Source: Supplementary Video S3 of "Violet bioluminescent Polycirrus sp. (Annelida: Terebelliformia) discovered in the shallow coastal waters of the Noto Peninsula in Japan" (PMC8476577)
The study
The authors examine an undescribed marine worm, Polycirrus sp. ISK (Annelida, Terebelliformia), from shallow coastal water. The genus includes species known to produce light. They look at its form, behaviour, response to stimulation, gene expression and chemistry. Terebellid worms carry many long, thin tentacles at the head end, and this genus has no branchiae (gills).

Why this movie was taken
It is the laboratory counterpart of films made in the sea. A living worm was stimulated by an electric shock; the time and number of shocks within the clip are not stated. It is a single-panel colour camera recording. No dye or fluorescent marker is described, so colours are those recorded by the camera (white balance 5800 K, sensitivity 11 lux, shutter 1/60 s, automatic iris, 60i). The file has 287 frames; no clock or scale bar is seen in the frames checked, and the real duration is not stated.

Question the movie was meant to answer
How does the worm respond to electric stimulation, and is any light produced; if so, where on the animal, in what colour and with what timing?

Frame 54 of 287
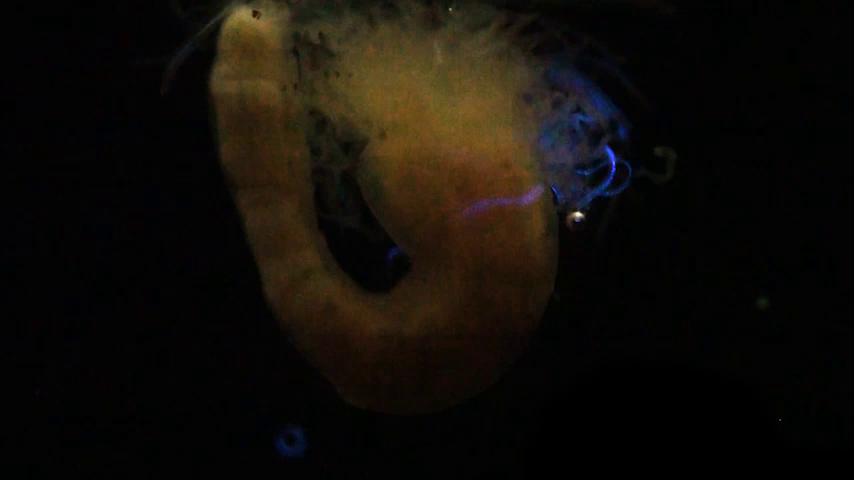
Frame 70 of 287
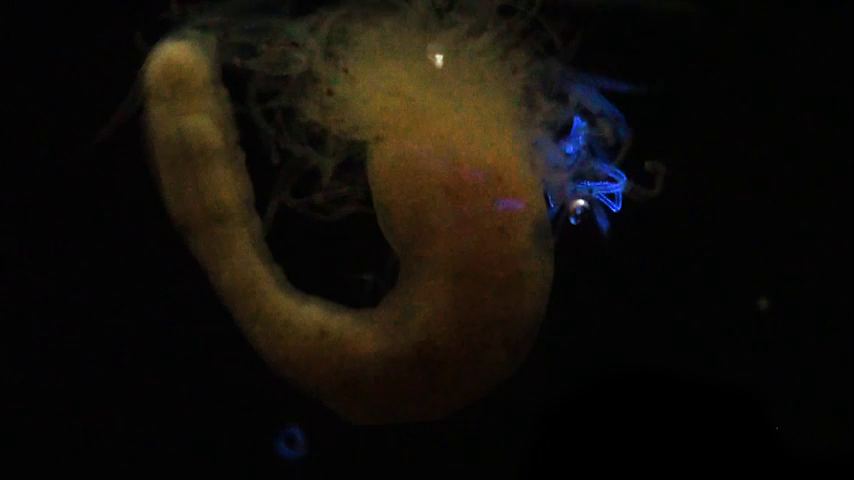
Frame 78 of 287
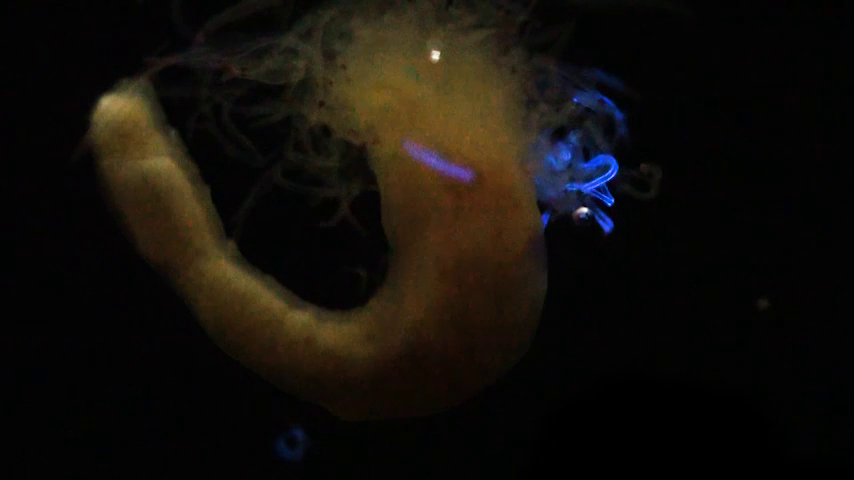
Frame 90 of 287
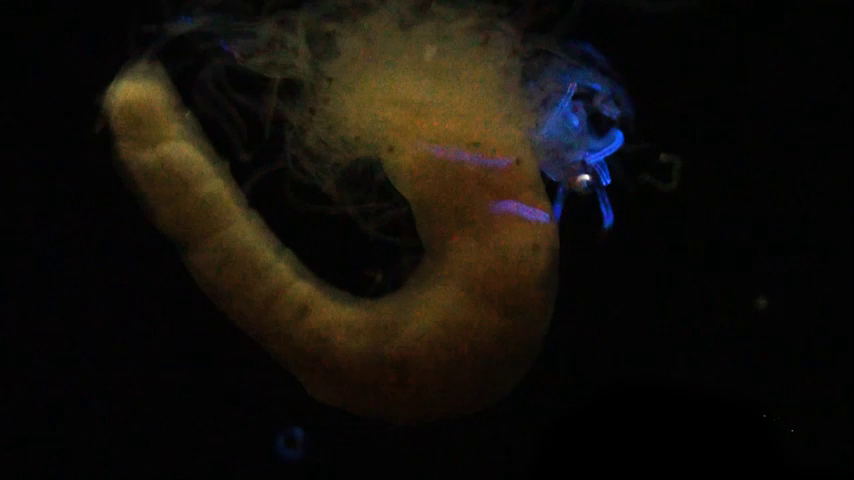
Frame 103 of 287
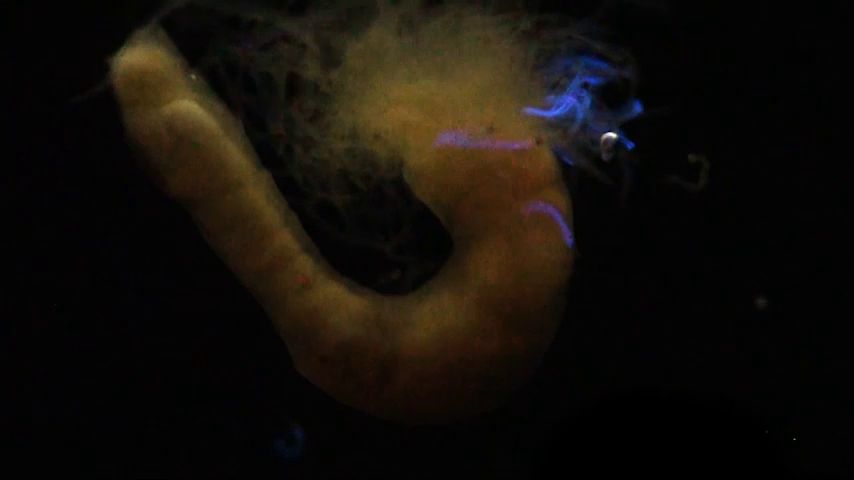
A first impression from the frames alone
Neighbouring tentacle stretches flash out of step within shared rounds of light. Seen: single stretches brighten and go nearly dark within one to a few frames, and neighbours do so at different times (frames 70-107, 180-188, 221-236). The trunk and detached coil stay steady, so the camera is not flickering. Many stretches also fall dark nearly together (about 118-122 and 279-282). Known from the work cited in the notes: pinched Polycirrus tentacles give trains of short flashes. Inference: light has two levels of control, a local pulse generator in each stretch and a shared permissive drive. The drive could be nervous or the shock itself.

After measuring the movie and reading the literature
Neighbouring worm tentacles often flash out of step
In one shocked worm, separate glowing stretches of tentacle flicker on and off every few frames, often at different times, as already reported for close relatives; some pairs may still be partly coordinated.

The decisive tests for mechanism cannot be run: shock times are not recorded, no nerve was cut, and only one worm was filmed under shock. What follows concerns that worm.

Polycirrus answers a shock with blue-violet tentacle light. Three stretches lying on or beside the trunk switch on, nearly vanish and return in place, 25 peaks in all, mostly 2-5 frames apart. A bubble, bare trunk and a detached glowing coil change by only 6-10% per frame, against about 60% for the two stretches over the trunk. The coil fades smoothly and does not flicker.

Row-by-row camera readout could make one common flicker look staggered. It does not explain this: while either trunk stretch goes dark, tangle light in the same image rows stays bright. The two halves of each stretch change together in 3 of 3 (r 0.76-0.92), but the two trunk pairs do not (0.07 and -0.35, both within chance). So neighbours there follow no detectable common waveform, and antiphase is not shown.

Later stretches are less clear. Of 14 pairs tested in total, four have positive correlations of 0.41-0.68. None passes a circular-shift test, but the windows are short. In field movie S2, distant spots are independent, while close ones range from opposed to strongly together. Partial coupling of some neighbours remains open.

The two-level model is only partly supported. Light fails nearly together twice, at f117-122 and f278-282. In the second the right leads by one or two frames, and after the dark gap the right relights some ten frames before most of the left. A shared drive is a guess, and a train of applied pulses is possible. The flicker-free detached coil does not favour a generator that works without the body, though one fragment proves little.

In 2 of 25 flashes, both in one stretch, the lit band moves along the tentacle faster than the body moves. I found no clear case in the other two stretches, so this is tentative.

The source paper states rapid flashes and plots a whole-worm fluctuating KCl trace, without separating tentacles. A 2023 paper says that 0.1 s flashes neither trigger neighbouring tentacles nor synchronise within an individual in two sister species, and names this worm P. ikeguchii. The main finding is thus a measured example of a known behaviour. Two older Polycirrus papers (1959, 1989) could not be read and may hold more of it.

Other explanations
1. Camera flicker, auto-iris, compression: rejected as main cause; three controls do not follow. Likelihood under 0.02.
2. Rolling shutter sampling one common fast flicker: rejected for U and L, since tangle light in the same rows stays lit. Not tested for the later left stretches. Likelihood 0.03.
3. Twisting, occlusion or focus: explains some slow tangle changes, not in-place one-frame drops such as f76-78. The later fixed boxes are more exposed to motion. Likelihood 0.05 for the main effect.
4. Repeated shocks, each tentacle answering its own subset: cannot be tested. The paper gives a 9 V battery pulse for the spectrum work and no times for S3. Likelihood 0.25 as a contributor.
5. Impulses conducted from a common source with delays, or partial coupling of neighbours: lagged L-U correlation over +/-4 frames has no clear peak, but 4 of 14 pairs lean positive. Likelihood 0.2.

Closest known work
PMC10049758 (opened by passages): in P. onibi and P. aoandon poked with tweezers, tentacles flash about 0.1 s for 0.3-1.1 s and flashes 'were not found to trigger the neighbouring tentacles or to synchronize in an individual'. It assigns Polycirrus sp. ISK to P. ikeguchii and reports repeated 0.1 s flashes in the field for it. Same: genus, flash time scale, lack of synchrony. Different: mechanical stimulus, sister species for the synchrony statement. Left as new: per-stretch traces for ISK under shock, and the tentative moving band.
PMC8476577 (source, opened): rapid flashes, no synchrony analysis.
PMC13245900 (abstract only): propagating light waves in a sea pen; different animal.
Johnson & Johnson 1959 and Huber et al. 1989 on Polycirrus flashes were not readable here.

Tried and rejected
Bubble-anchored tangle boxes: the bubble track jumped after about f98, so these correlations are unused, including R-upper 0.70 and R-loops -0.72, which fall in the bad span. First L box picked up U after f70; replaced by tighter kymographs. Optical-flow spikes at f13 and f32 are estimator failures. U-R antiphase: not significant. S2 even/odd-frame artefact: 13 spots against 24, far spots uncorrelated, so no single global alternation, but a bias is not excluded. Moving band sought in U and R: no clear further case.

